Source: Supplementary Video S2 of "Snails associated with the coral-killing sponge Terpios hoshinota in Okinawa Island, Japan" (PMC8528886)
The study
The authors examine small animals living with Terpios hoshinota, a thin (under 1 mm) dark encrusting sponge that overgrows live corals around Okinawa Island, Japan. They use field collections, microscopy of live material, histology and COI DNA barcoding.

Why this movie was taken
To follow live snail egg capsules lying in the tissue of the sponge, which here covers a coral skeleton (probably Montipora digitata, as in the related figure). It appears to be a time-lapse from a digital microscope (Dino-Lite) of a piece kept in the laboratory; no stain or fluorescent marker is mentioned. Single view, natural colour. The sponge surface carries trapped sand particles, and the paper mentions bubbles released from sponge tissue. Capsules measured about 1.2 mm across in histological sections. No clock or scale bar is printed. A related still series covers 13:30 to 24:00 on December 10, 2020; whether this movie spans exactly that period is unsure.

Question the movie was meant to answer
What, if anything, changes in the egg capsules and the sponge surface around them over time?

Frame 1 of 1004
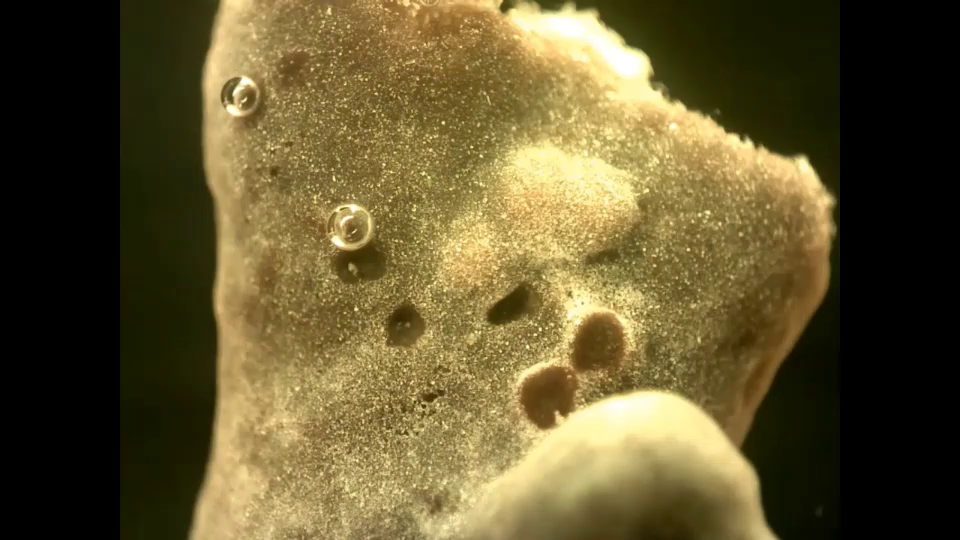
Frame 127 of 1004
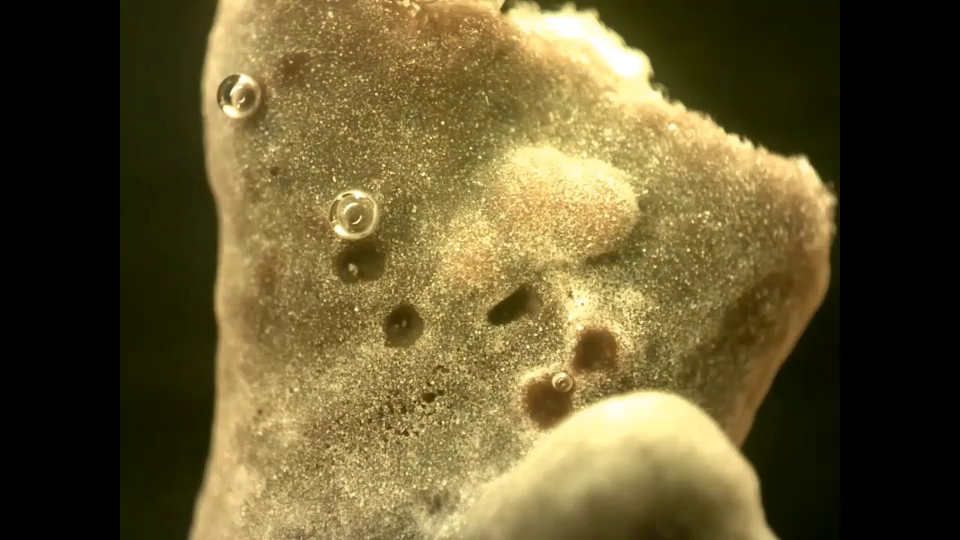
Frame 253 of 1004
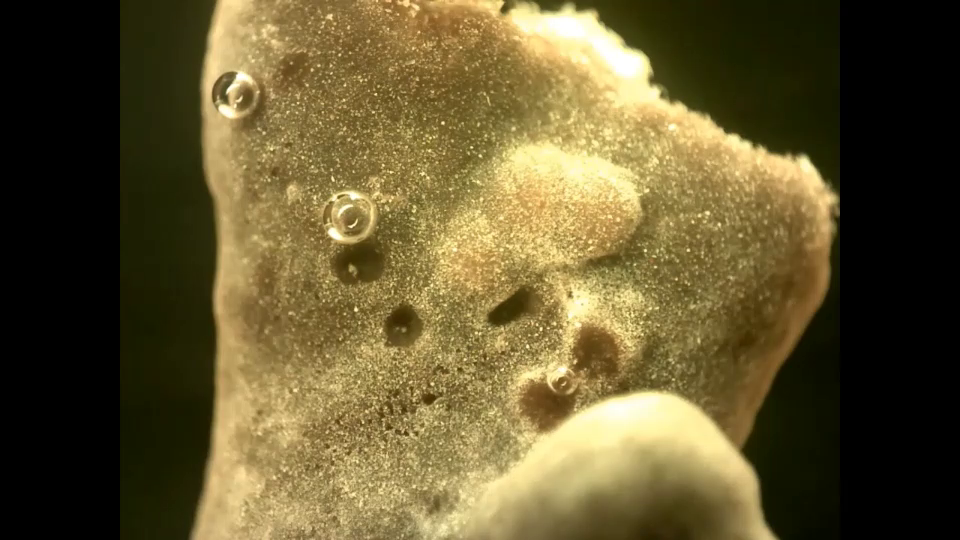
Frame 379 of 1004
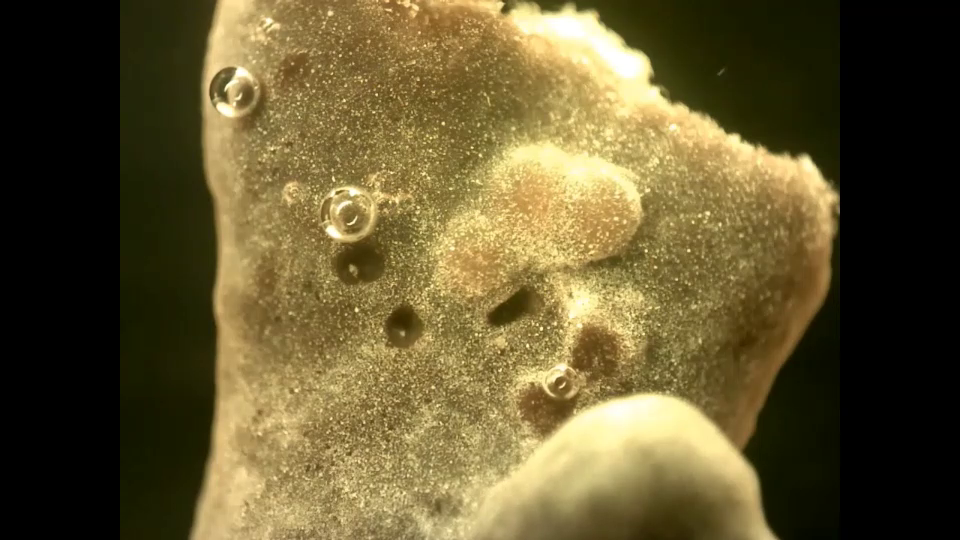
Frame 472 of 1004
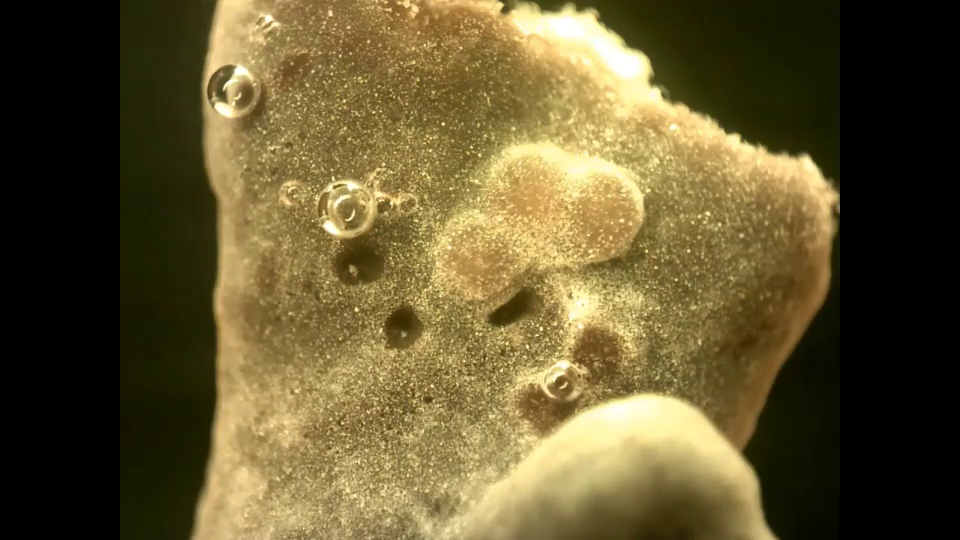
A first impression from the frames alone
Host sponge skin stretches several-fold over swelling capsules, then draws back over them after emptying. Seen: grains move outward from three centres until crowns are almost bare, with scattered grains still over the capsules at 688; after emptying, grains move inward and the dark windows narrow, fast then slowly. Inference: a very thin living cover may persist until release, so larvae may have to pass both capsule wall and host skin. Swelling could thin the host cover as well as open the capsule. The fast phase fits elastic recoil and the slow phase fits epithelial creeping, but the images do not show whether skin is intact at 717.

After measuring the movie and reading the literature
Grain-bearing sponge surface stretches over snail capsules, then recoils
Over three snail egg capsules buried in one sponge, the grain-covered surface spread about two- to nearly fivefold in area as the capsules swelled, then drew back most of the way after the larvae left; whether the thinnest part is living sponge or only capsule wall cannot be seen.

The tests that would name the stretched layer, such as a membrane dye, timed histology or dead sponge, cannot be run on this movie. What follows is about movement, in one sponge piece with three snail egg capsules.

The movement is real in 3 of 3 capsules. As they swell, grains on the surface spread from three centres. Tracked grains over the capsules enclose 2.2 to 4.7 times their first area at frame 717, and 2.1 to 4.5 times when only tracks that survive a round trip are kept. A count needing no tracking agrees: grain density on the crowns falls from about 20-21 to 6-9 per 1000 pixels and ends at 19-23, while a distant patch stays at 15-19. Far tissue changes by 2%. The crowns are sparse, not bare.

Release is seen as a local opening: in the lower-left capsule an off-centre dark window is absent at 719 and present at 721. Rim grains move inward in 3 of 3 capsules. On the inner crown, grains are followed convincingly through emptying in only 1 of 3, the right capsule, at one of its two steps: 24 of 34, against 1 in a mirrored control.

The return is large but not complete everywhere. Rim-dominated areas come back to 0.87-1.02 of the start. Crown-weighted sets end at 1.16, 1.00 and 1.51; the right capsule remains enlarged. Single grains stop 7-10 px from where they began.

The best explanation is a deformable sheet with grains attached. Loose grains would not return. The surface just outside the rim also stretches and relaxes at two capsules, hardly at the third, so host skin probably takes part. On the clear inner crown, skin and capsule wall look alike, and I put living sponge cover there at about even odds. That larvae cross two layers is inference. So is elastic recoil for the abrupt step, and creeping for the slow phase. A bubble scar without a capsule gave no clear answer, and two older holes stayed open.

The source paper already reports swelling and falling sand density, and its Figure 6 shows grains back at the end without comment. Stretch and return are not discussed. Sponge wounds are known to contract and then be re-covered slowly. This is a new case of that general kind, and a modest one.

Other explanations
1. Inner-crown grains stick to the capsule wall with no sponge left there; the wall stretches and collapses (about 45-55% for the inner crown, about 25% for the whole pattern). For: clear crown, larvae sharply seen, outer ring hardly moves at R. Against: grains begin as ordinary sponge surface, and the ring beyond the rim moves at LL and UL.
2. Loose grains slide off a dome (about 3%). Against: they move inward again and density recovers in 3 of 3.
3. Sponge actively withdraws its skin and then creeps back (about 15% as a contribution). For: slow UL closure. Against for the fast step: it coincides with emptying.
4. Imaging artefact (about 2%). Against: far area 1.02, far grain density steady, lighting step without a jump, different release times.
5. Inward phase is creeping only (about 10%). Against: an abrupt inward step at emptying in 3 of 3. It may still explain the slow part.

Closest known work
Nearest: PMC8528886 (source, opened): same event; reports swelling and lower grain density. Left as new: that the grains spread on a sheet and draw back, and by how much.
PMC4536211 (opened, passages): in cut Oscarella, the wound shrinks slightly by mechanical contraction, then skin cells spread over 12-24 h. Same: fast then slow. Differs: cut wound, no guest.
PMC4556153 (opened, passages): Halisarca; earlier work proposed stretching of neighbouring skin, the authors instead find new cells over 24-72 h.
PMC7471954 (opened, passages): Rapana capsule wall, reversible deformation slightly above 50% and a hatching aperture; supports the capsule-wall rival, no host.
PMC1502136 (not opened, search hit only): Tethya contractions.
Searches for cerithiopsid spawn in sponges found only the source. Older snail literature (for example Lebour, recalled, not read) was out of reach.

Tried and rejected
Results against the reading: R crown ends 1.5x enlarged; UL per-grain recovery only 38% and R outer ring 22%; inner-crown matching weak in LL, UL and R at 719-723; the jump search tests only inward or zero shifts, so direction in low-match sets is biased; bubble-scar dark area falls 1125 to 106 px by frame 471 but its tracked rim does not close steadily; two older holes stay open (slit 947 to 590, round 573 to 392 px, partly the lighting step), so holes in this surface need not close fast. Dark-area counts across frame 474 were not used. No exact clock. Artefacts from drift, splice and lighting rejected. Correction to my first draft: full area recovery holds for rim-dominated sets, not for every crown.

